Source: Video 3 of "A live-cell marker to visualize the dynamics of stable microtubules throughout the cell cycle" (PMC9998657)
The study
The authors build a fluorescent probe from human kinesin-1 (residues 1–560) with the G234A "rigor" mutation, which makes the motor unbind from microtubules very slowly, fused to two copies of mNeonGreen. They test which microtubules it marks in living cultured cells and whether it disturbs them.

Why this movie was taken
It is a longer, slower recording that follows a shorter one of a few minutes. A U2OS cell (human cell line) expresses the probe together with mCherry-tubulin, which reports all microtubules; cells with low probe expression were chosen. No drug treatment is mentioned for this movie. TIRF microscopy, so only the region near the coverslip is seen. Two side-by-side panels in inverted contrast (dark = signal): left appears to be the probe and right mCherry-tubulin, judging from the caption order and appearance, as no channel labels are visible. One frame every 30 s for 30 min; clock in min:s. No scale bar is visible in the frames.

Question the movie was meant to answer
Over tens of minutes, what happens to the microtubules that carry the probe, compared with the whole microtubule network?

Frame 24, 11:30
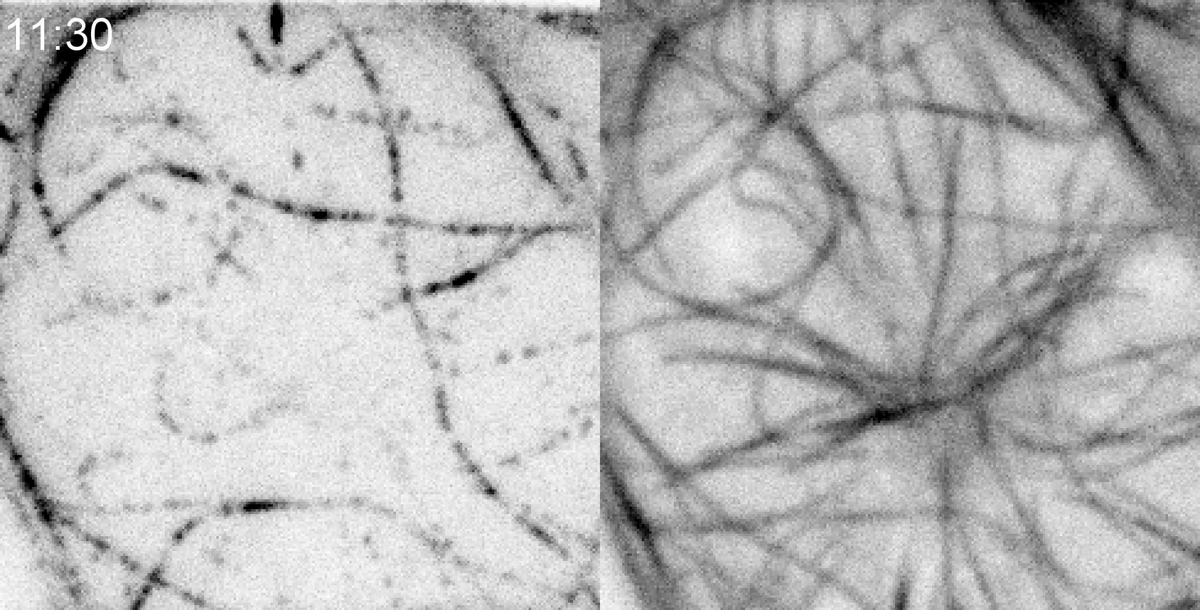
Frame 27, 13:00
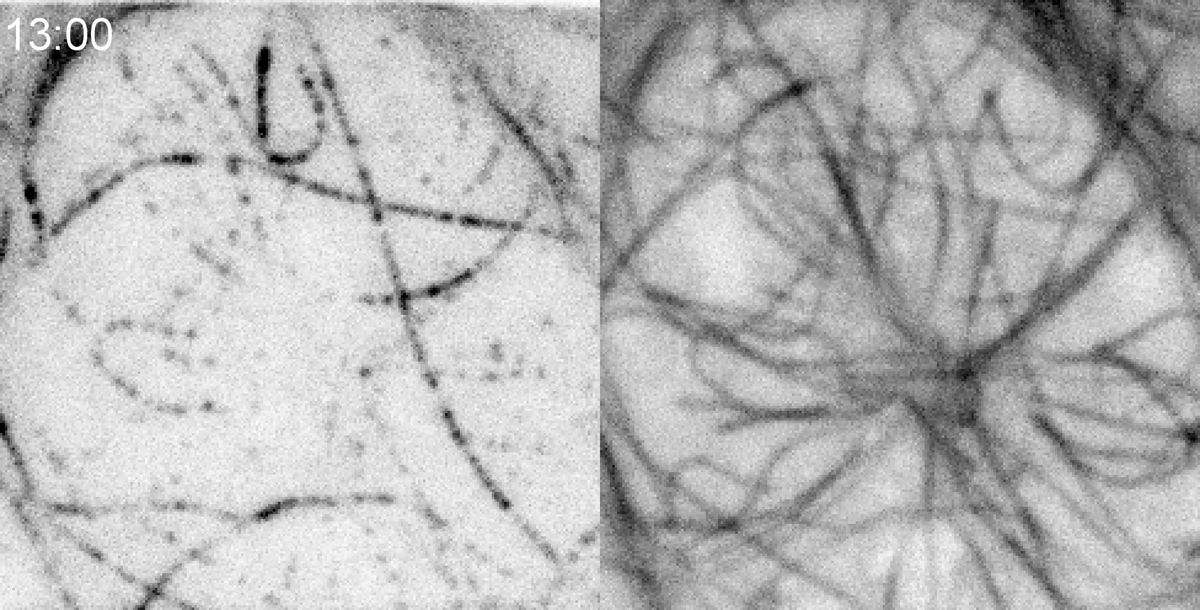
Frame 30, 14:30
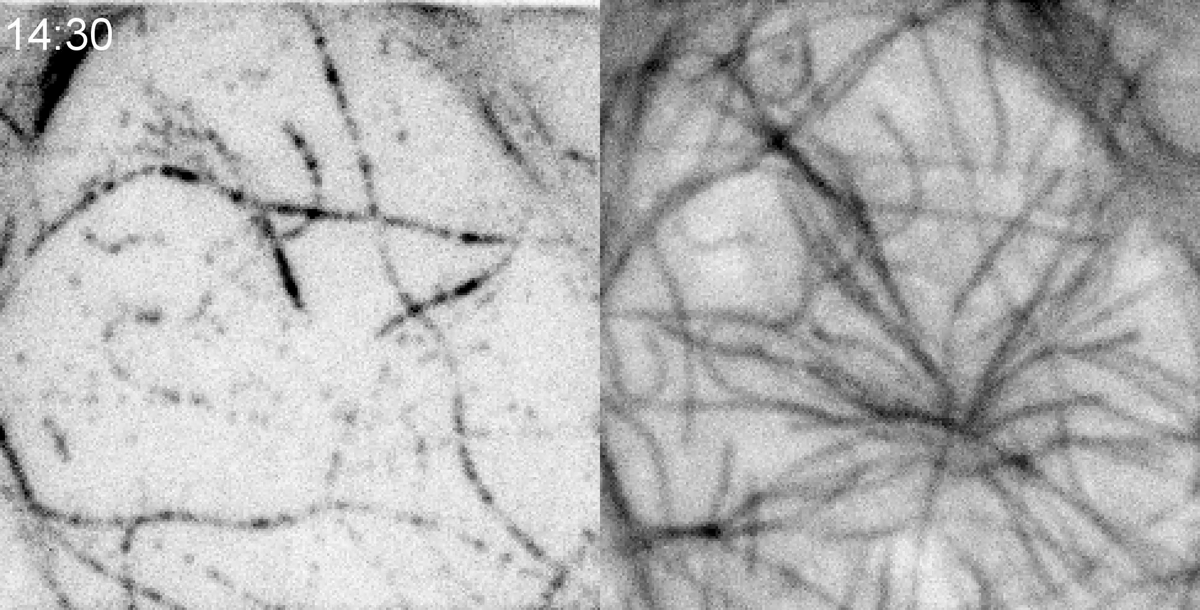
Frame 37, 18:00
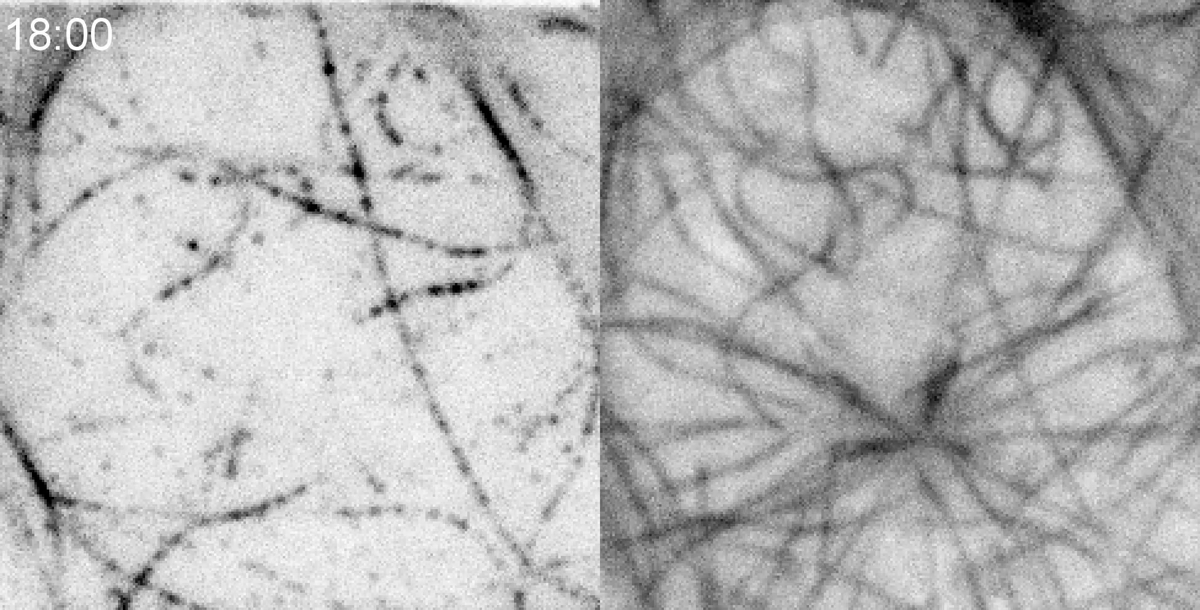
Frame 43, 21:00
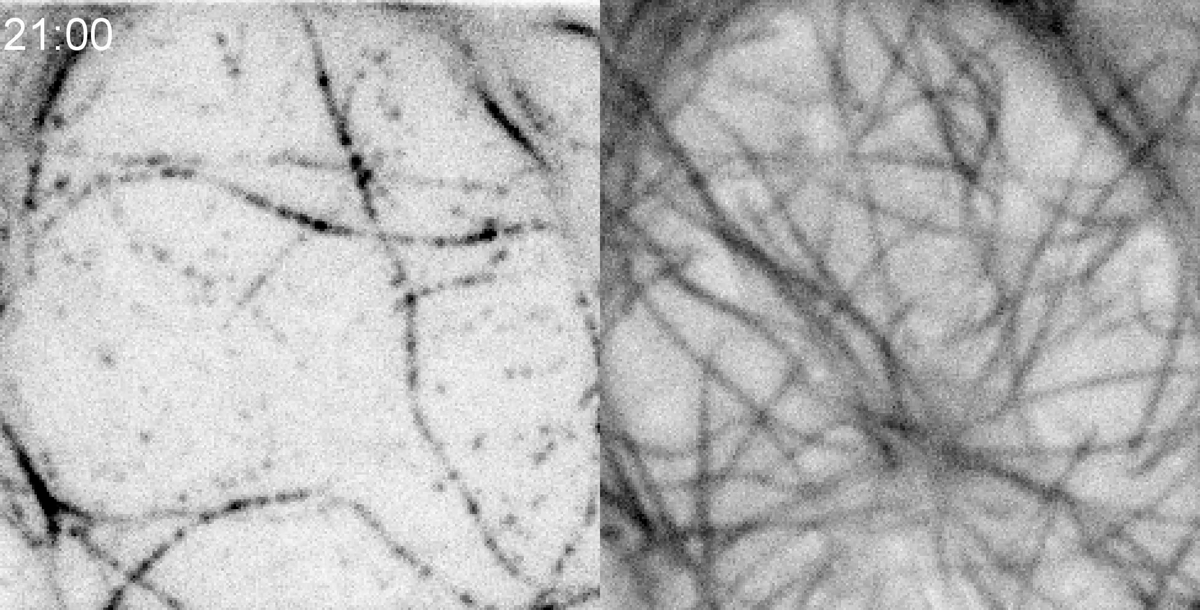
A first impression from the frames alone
A folded marked microtubule may break at its bend: the dense limb travels inward alone while the beaded limb stays behind. Seen: rod and beaded arm form a hairpin at 12:30-13:00 and a V whose apex sits in the dip of the cross-cell track at 13:30. By 14:30-15:00 the dense rod lies mostly beyond the track with the arm still close. At 16:00 the rod is a separate short arc in the interior, while a beaded U-loop lies on the near side of the track. Established: microtubules bent very tightly can break. Inference: the bend may have broken or been severed as it was dragged past the track, releasing a short dense piece. This qualifies the earlier conclusion of no visible breakage. Alternatives are two microtubules that were never joined, or a joining stretch outside the TIRF layer or without probe. The later faint hook that almost reaches the rod at 19:30 keeps a continuous looped filament possible.

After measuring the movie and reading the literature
Two microtubules met; probably neither one broke
A short bright microtubule seems to snap off a folded partner, but in this single event the partner was already a U-shaped filament before the bright one arrived, so the best reading is that two separate filaments met, bent and parted.

The test that would settle this, following the contact at about one-second steps and in depth, cannot be run on a 30-second movie. With that limit, one event in one cell was examined.

The first reader saw a bright rod and a beaded arm form a hairpin, pass a long filament crossing the cell, and come apart, and suggested that one microtubule had snapped at its bend. The sequence of pictures is real. The hairpin is most likely two filaments overlapping.

At 11:00, before any rod is visible, a shallow U already lies near the upper edge. At 11:30 the rod's tip appears inside the mouth of that U, which has a limb on each side. The left limb, which a single folded filament would not need, is detected in five of five frames from 11:00 to 13:00, at or above the 95th percentile of both panel-wide and nearby random placements. At 12:30 about 1.1 micrometres without probe separate rod and U. At 14:30 the arm meets the rod on its side, with marked rod on both sides of the contact, rather than at its end. Afterwards the arm is one end of a loop running left in three of three frames, not a stump.

Several measurements do not help this reading. The U's right limb is weak at 12:00, and its bottom is patchy at 11:00 and 12:00. The gap at 11:30 is not clearly empty. At 13:00 probe bridges rod and U. Tubulin lies in the 12:30 gap, where a radial strand also runs. After 15:30 the rod looks shorter and its brightness swings, perhaps from height above the coverslip (inference). The bend, 1.2-1.35 per micrometre, was near published breaking curvatures of 1.4-1.5, so a break was plausible, simply not shown.

I put two never-joined filaments at about 85%, an unseen join at 7%, a break at 5%. Identity from frame to frame is inferred, because filaments that slide at about 0.7 micrometres per second can exchange places between frames.

Left over: the U deepened as the rod advanced and later relaxed. Pushing, a passing link or coincidence would all look like this; the cause is untested.

The source paper uses this movie for persistence beyond 30 min and prints its 15:00 frame without comment on these filaments. It reports true breakage in Fig S3B, from another recording. Breakage of a looping microtubule is also known in PtK2 cells (PMC13159159). Sampled frames of four of four other movies show no break at a bend, though brief breaks could be missed.

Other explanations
Exclusive alternatives: (1) one folded filament broke at its bend, about 5%. For: hairpin look at f27-28, curvature 1.2-1.35 per um. Against: U precedes contact; gap at f26; rod marked on both sides of the f30 contact; length about constant f27-31. A direct test needs seconds-scale, depth-resolved imaging. (2) One filament joined through an unmarked or out-of-focus stretch, about 7%. For: tubulin in the f26 gap. Against: a radial tubulin strand runs through the same place; no probe bridge at f32-34 (10th, 29th, 45th percentile), though tubulin is indecisive there (6th, 81st, 69th). (3) Other, including artefact, about 3%; no repeated frames.
Compatible with the best explanation: the rod pushed or was briefly linked to the U (about 40%; not tested; simple coincident movement remains), and the rod after 15:30 is a different filament (about 20%).

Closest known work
Nearest: PMC9998657 (source; passages opened) shows breakage (Fig S3B), sliding, looping and deformation of marked microtubules; what differs here is a contact between two filaments with no break shown. PMC13159159 (passages opened): rare breakage of a looping, highly curved microtubule in PtK2 cells, and breakage by kinesin-driven buckling in vitro. PMC9719553 (passages opened): breaking rate rises with curvature, in vitro; cites in-cell breakage at 1.4-1.5 per um. PMC5364406 (passages opened): kinesin-1-preferred acetylated microtubules in COS-7 cells are curved and keep bending. Left as new: at most one anecdotal case of one stable microtubule apparently deflecting another, untested.

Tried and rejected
Minimal-path tracing with random controls returned no output; replaced by ridge scores along hand-placed lines with 200 random placements. Positive control: cross-cell track, 100th percentile in probe, but only 81st in tubulin, so tubulin non-detections carry little weight. Lines were hand-placed and include a 7 px search, so they support what is visible rather than being blind tests. No positive control for detecting a break was run on raw data, because the Fig S3B recording is not among the movies; I only viewed the figure. Bead matching between frames not attempted (30 s steps). Rod masks are clipped at the image edge at f24-26 and partly saturated (up to 41% at f34).

